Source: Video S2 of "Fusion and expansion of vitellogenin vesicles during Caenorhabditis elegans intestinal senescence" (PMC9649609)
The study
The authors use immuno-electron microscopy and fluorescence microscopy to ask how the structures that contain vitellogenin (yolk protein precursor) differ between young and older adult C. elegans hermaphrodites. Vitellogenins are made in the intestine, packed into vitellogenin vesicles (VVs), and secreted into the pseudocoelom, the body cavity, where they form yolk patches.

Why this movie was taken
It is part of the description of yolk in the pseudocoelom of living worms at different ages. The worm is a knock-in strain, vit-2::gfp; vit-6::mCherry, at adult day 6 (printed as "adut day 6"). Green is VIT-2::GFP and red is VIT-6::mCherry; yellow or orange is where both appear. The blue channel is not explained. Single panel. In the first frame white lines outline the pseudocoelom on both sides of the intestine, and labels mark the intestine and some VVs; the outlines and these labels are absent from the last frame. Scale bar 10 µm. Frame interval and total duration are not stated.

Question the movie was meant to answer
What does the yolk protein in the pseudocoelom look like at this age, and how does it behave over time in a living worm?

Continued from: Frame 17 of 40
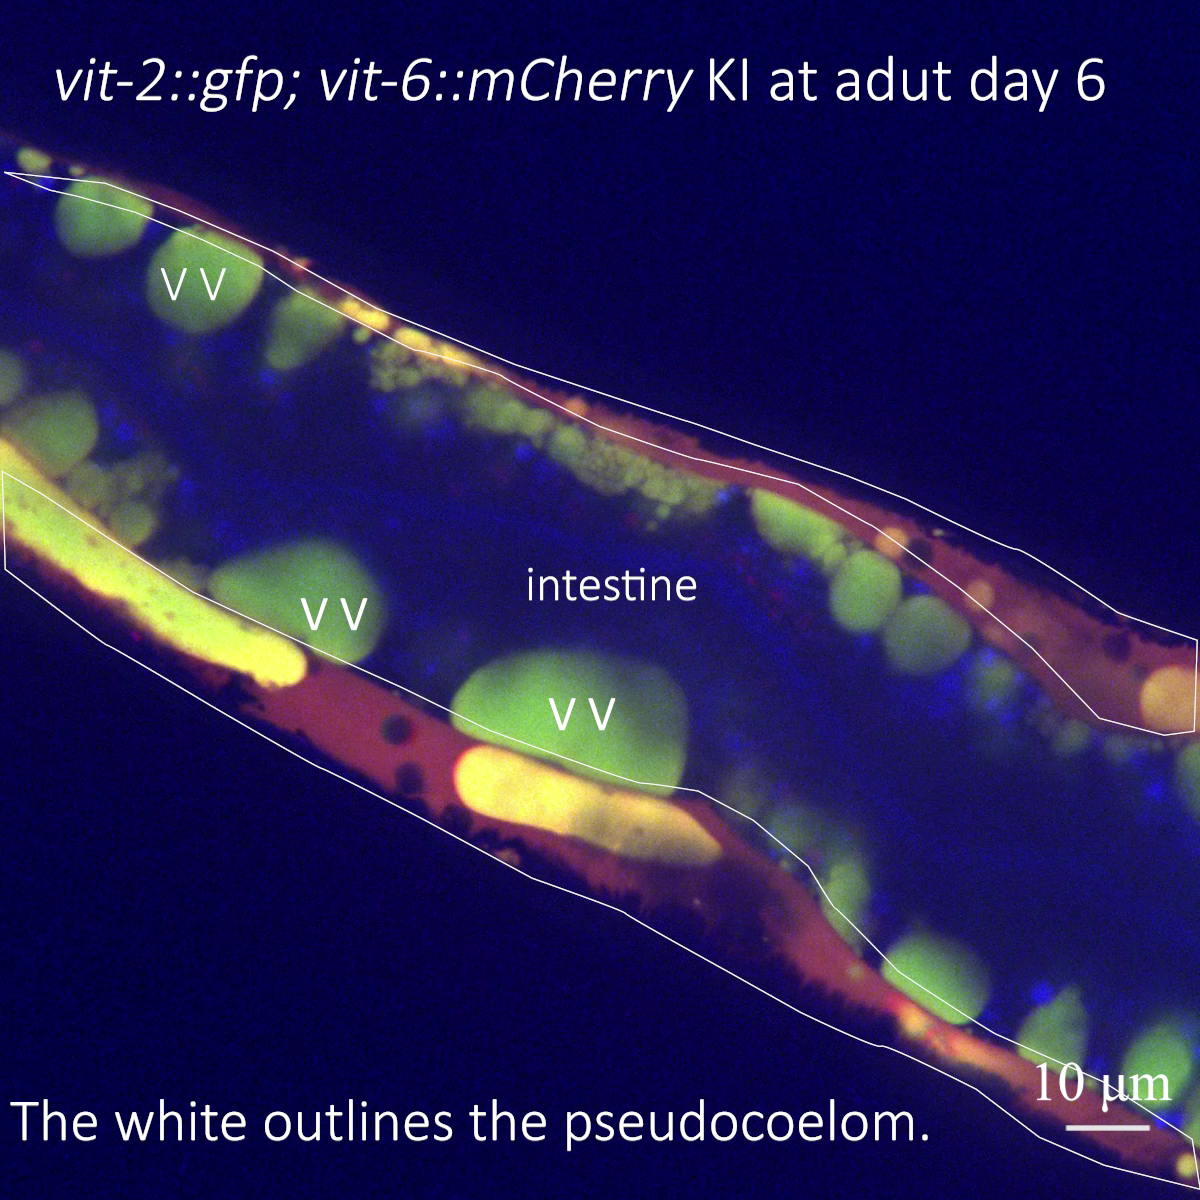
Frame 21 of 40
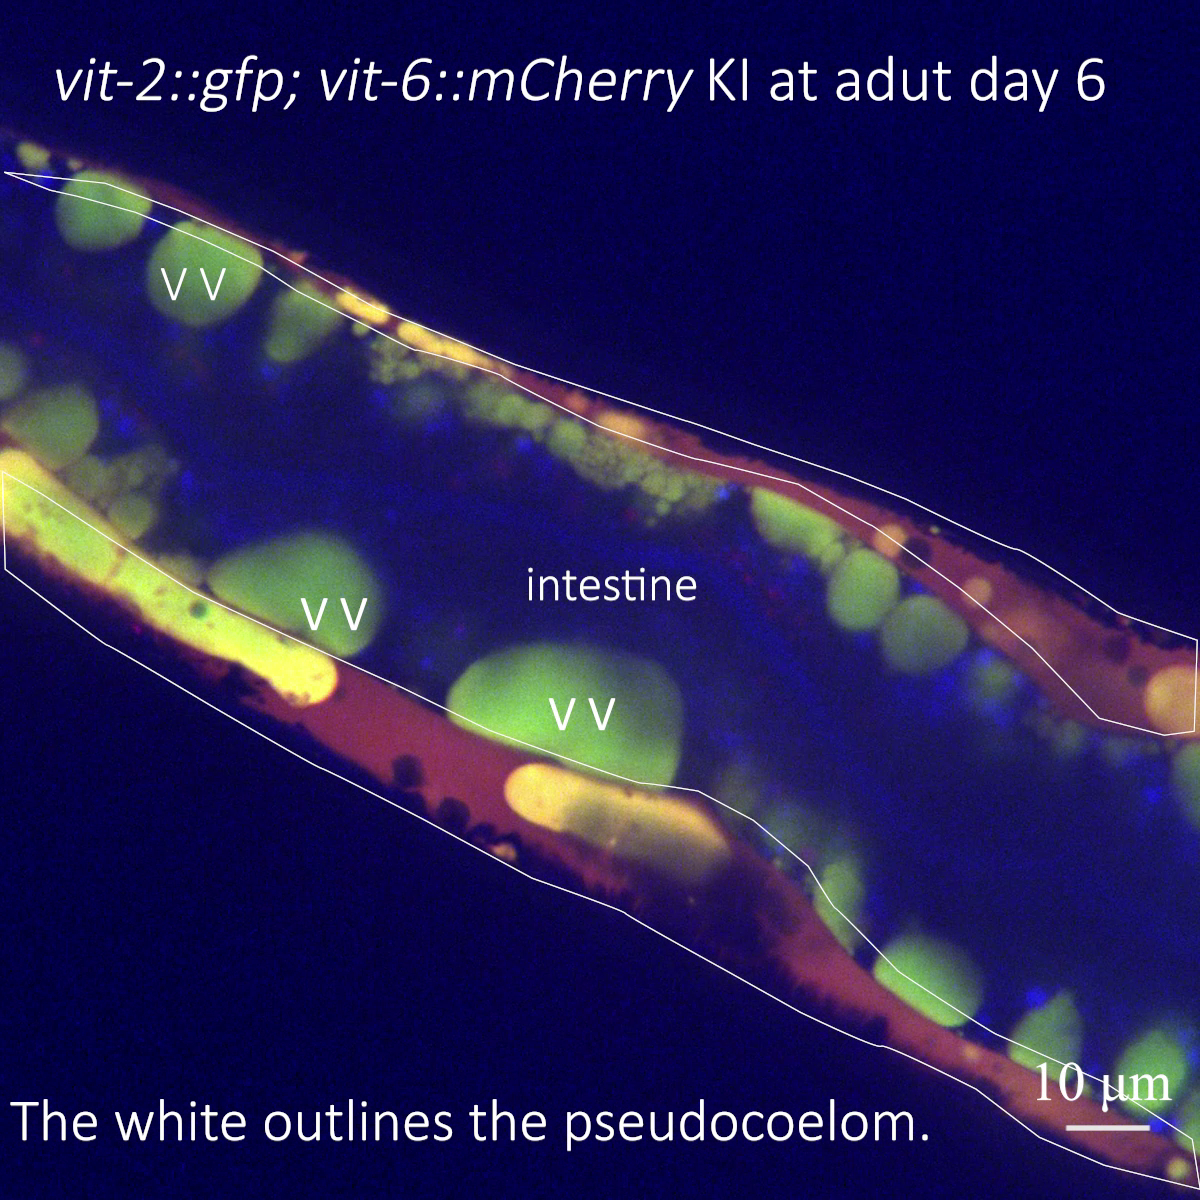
The body fluid swings forward again in one main pulse, and the yolk responds like a soft liquid. The large VIT-2/VIT-6 patch advances about 4 µm and the smaller patch's rear end about 6 µm, while nearby intestinal VVs shift less than 1 µm the other way. The smaller patch's visible front end hardly advances, so it seems to shorten. It may compress where the channel curves around the gut, but its dim front half begins at nearly the same place beside the gut although the patch has slid, so fixed tissue or a drop in focus more probably hides the front.

Its rear is first drawn to a point, then becomes blunt as it moves slightly farther. Interfacial tension would round a liquid this way, though a changed focal plane could too. VIT-rich material leaves the narrow passage ahead, leaving VIT-6-rich fluid and a few beads.

One dark body disappears from the fluid, while its neighbour by the body wall stays put, probably attached. Across the gut, the round patch also advances slightly, so opposite flow on the two sides, suggested earlier, is not a fixed rule.

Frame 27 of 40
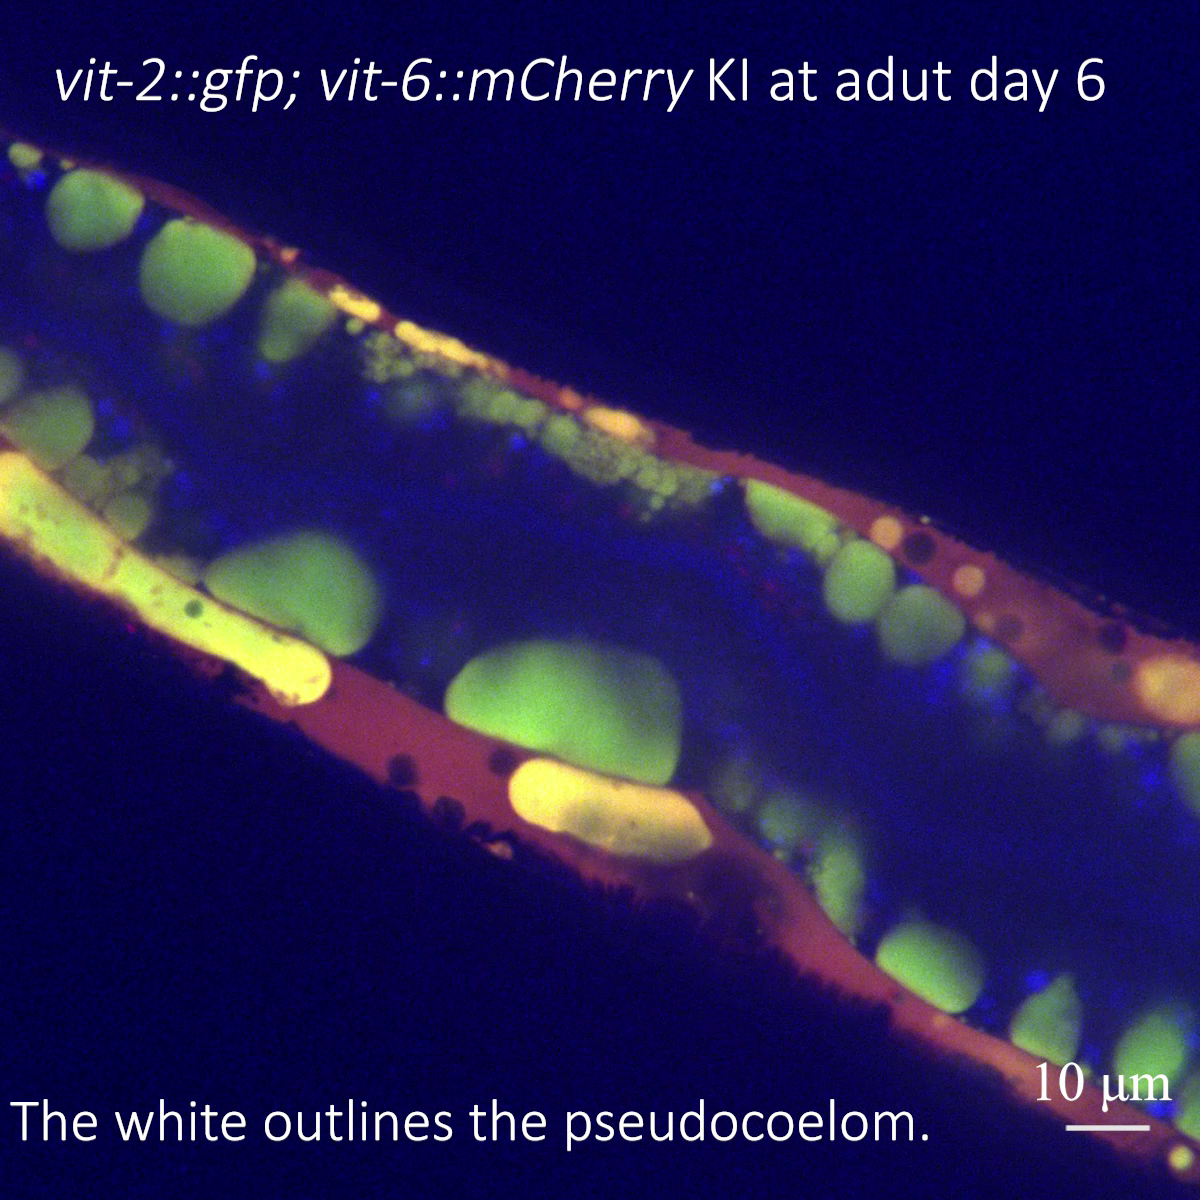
The body fluid has nearly stopped sloshing, so the yolk stays where the last pulse left it. Both VIT-2/VIT-6 patches slip back and partly or fully recover by only about 1-2 µm, compared with 4-13 µm in the larger swings, while the neighbouring VVs hold still. The drive is therefore intermittent, as expected if occasional body or gut movements push the fluid. The patches neither meet nor disperse: some 25 µm of VIT-6-rich fluid still separates them, and their ends stay blunt and smooth, as for a cohesive liquid phase distinct from that fluid.

Most other changes reverse with focus. The smaller patch's dim front half brightens, dims and brightens again, and a dark body beside its rear end appears, vanishes and returns with it; across the gut, yolk droplets and dark bodies sharpen too. The edge of the dim half keeps its place beside the gut throughout, so overlying tissue or focus probably dims the patch there, not compression, and the dark body said to disappear from the fluid had probably just left the focal plane.

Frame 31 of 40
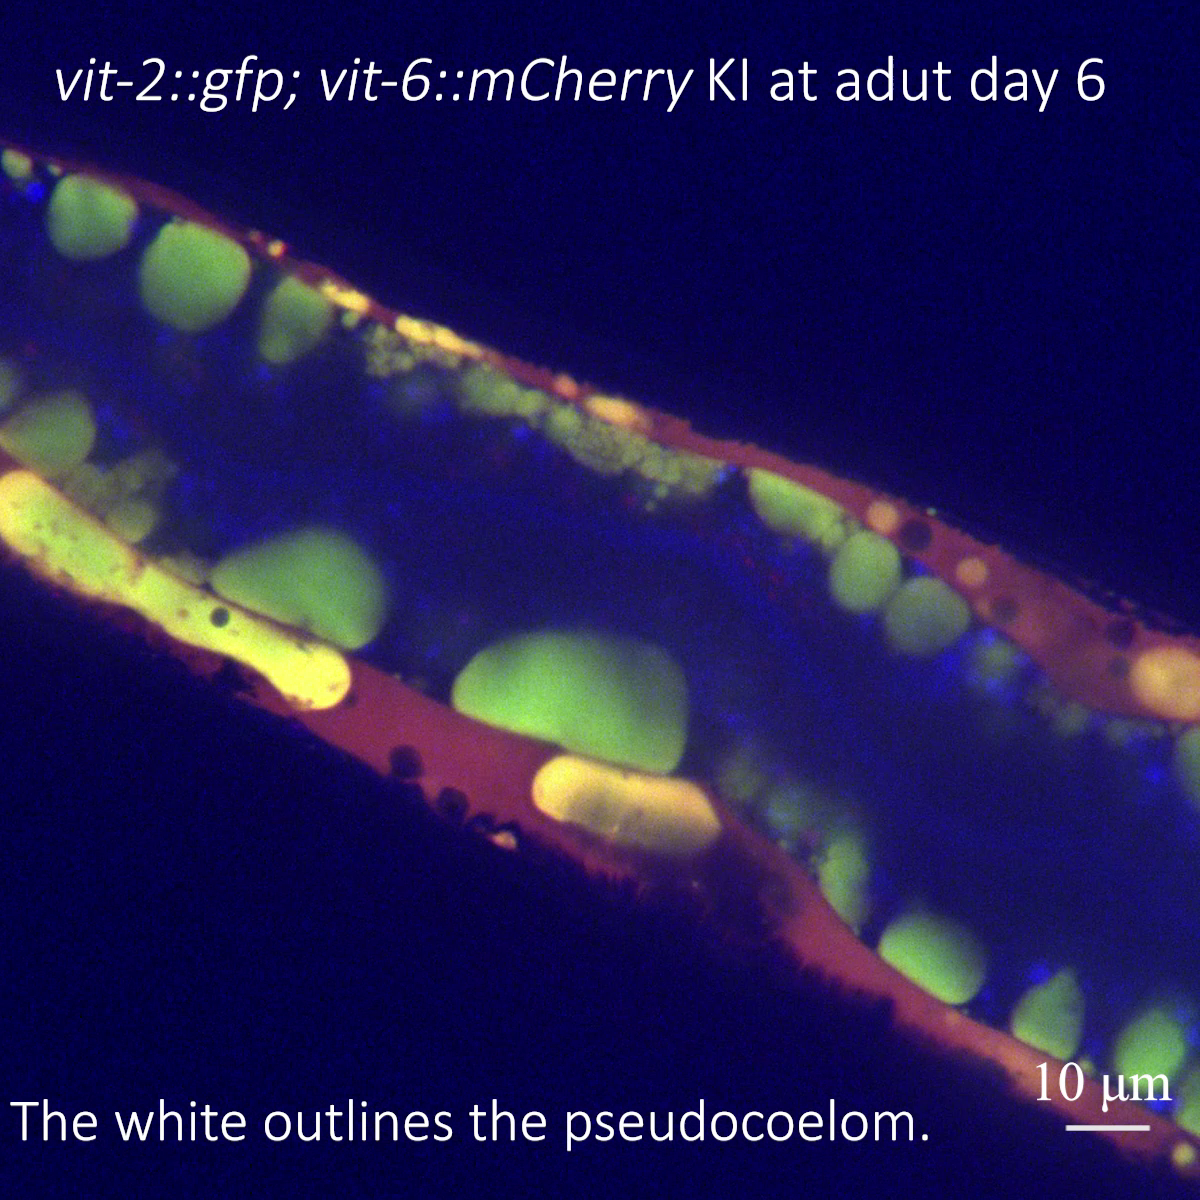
The body fluid gives one more weak forward push, showing that sloshing has not ended. Both VIT-2/VIT-6 patches advance about 2-3 µm, mostly in a single step, and the fluid gap between them stays almost constant, as if one column of fluid carries both. The intestinal VVs and the dark bodies by the body wall shift only about 1 µm or less. The last small shift moves gut and yolk together, so it is probably worm movement.

The smaller patch's rear end advances more than its front, which scarcely outpaces the VVs, so its visible length shrinks again where the channel curves. The dim part begins at the same place beside the gut while the patch slides past, so the front is probably passing out of view there; compression of a soft liquid cannot be excluded. The dark body beside its rear end vanishes again, possibly by leaving focus. The large patch's rounded trailing end reappears; the patch stays whole.

Across the gut, the round patch slips slightly backward, consistent with fluid redistributing around the intestine.

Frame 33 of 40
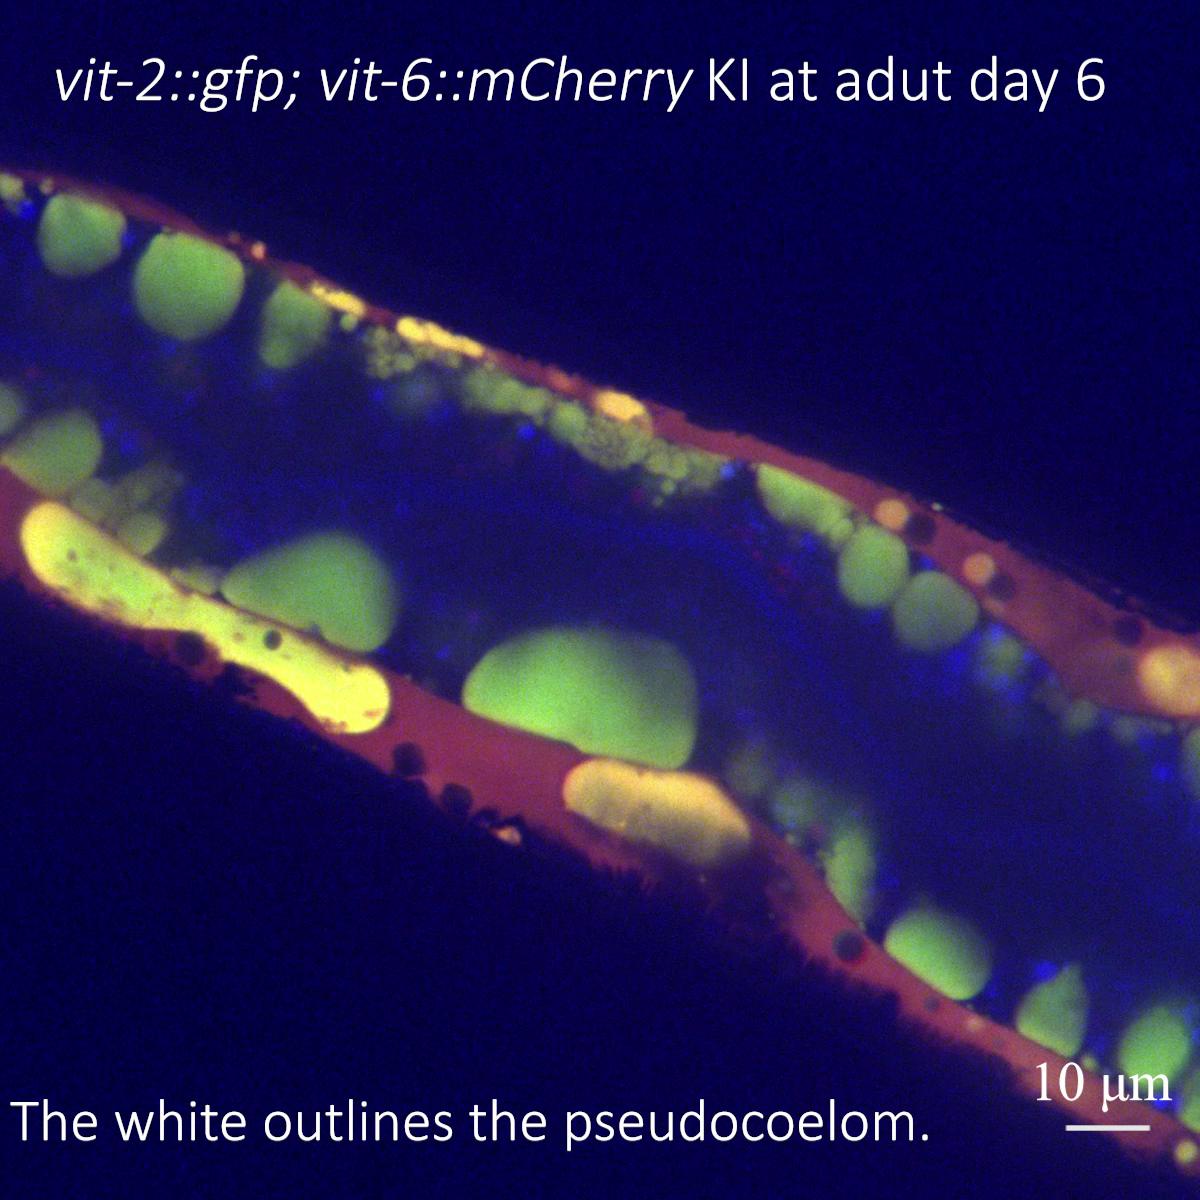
The body fluid pushes yolk forward again, this time while the worm itself bends slightly. The large VIT-2/VIT-6 patch advances about 5 µm and the smaller one nearly 4 µm, against roughly 1 µm for the adjacent intestinal VVs. Meanwhile gut and body wall beside the large patch's trailing end shift by about 2 µm, while those farther along shift less. This fits body bending squeezing fluid along the channel, although timing alone cannot prove cause.

The large patch stays whole and deforms as it passes: a waist appears beside a dark body at the body wall, ahead of which the yolk swells into a rounded end. Its inclusion travels nearly 7 µm, farther than either end, so the interior probably shears like a soft liquid. The smaller patch's two ends advance about equally, so it does not shorten further.

Dark bodies now visible in the VIT-6-rich fluid ahead may have been carried in or have entered focus. Across the gut, the round patch moves only with its neighbouring VVs.

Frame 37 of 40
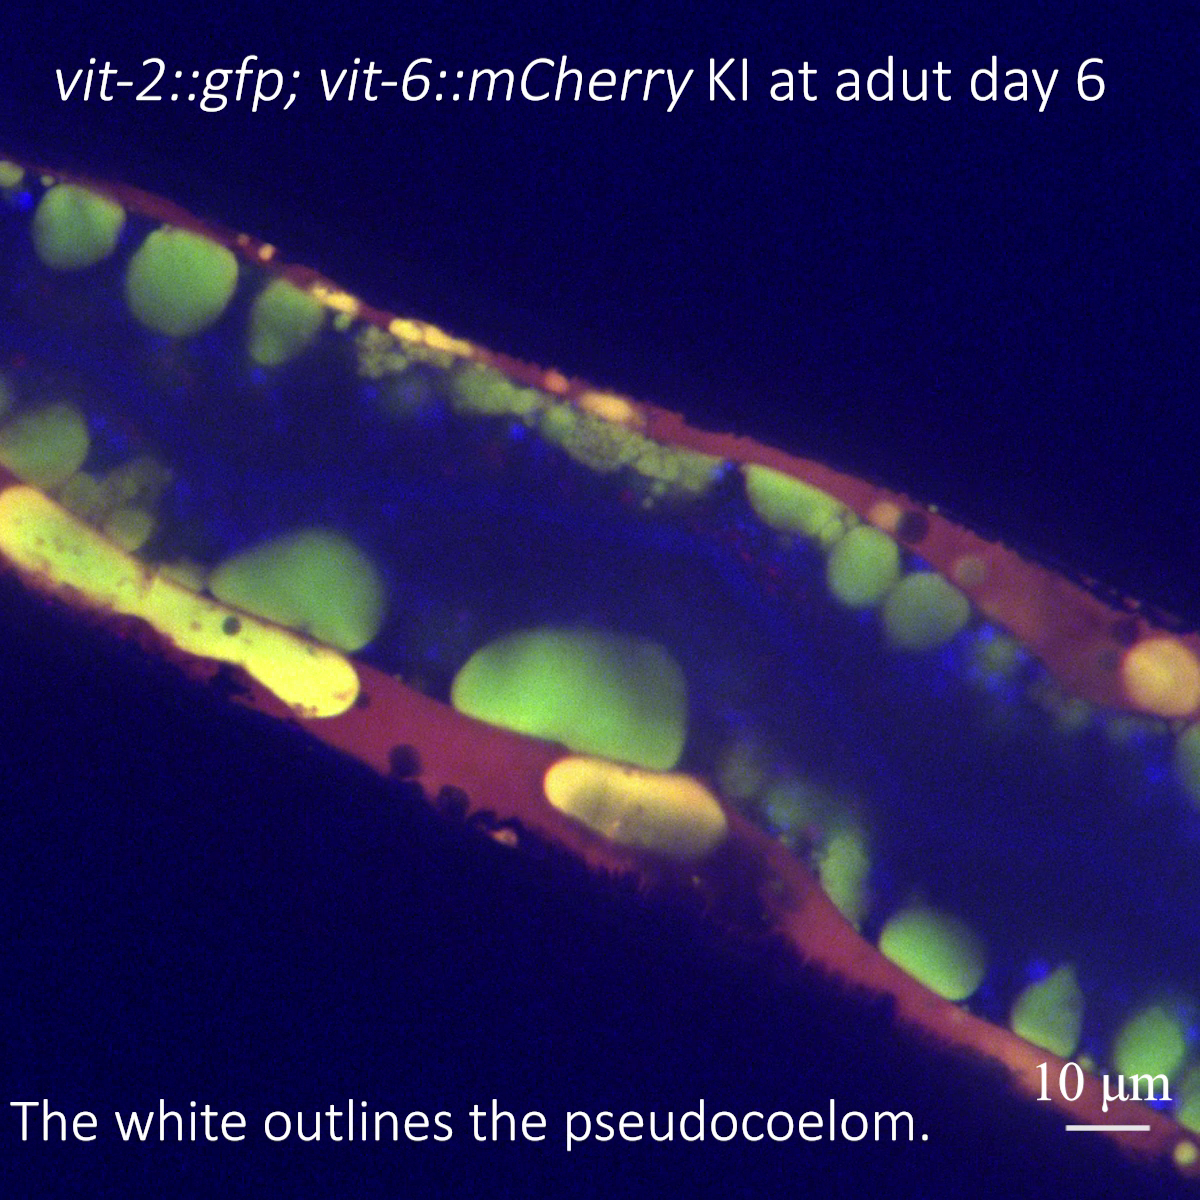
The body fluid swings back again, first as the gut itself shifts, then with yolk sliding past nearly stationary VVs. The large VIT-2/VIT-6 patch retreats about 4 µm at its leading end and the smaller one about 2.5 µm, while nearby intestinal VVs shift about 1.4 µm the same way, all in the first step. In the second step the VVs hold still while both patches slide back about 2 µm, so even the smaller patch flows along the channel and is not simply carried by the gut.

The large patch remains continuous, but its inclusion retreats about 5 µm, again outrunning the leading end, as expected if soft yolk shears internally. The gut-facing cleft returns as the patch retreats, while the waist at the body wall weakens and the dark body beside it fades from view. These shape changes are probably reversible effects of the channel, tilt or focus, not division. Across the gut, the round patch moves scarcely farther than its VVs, so little net flow is evident there.

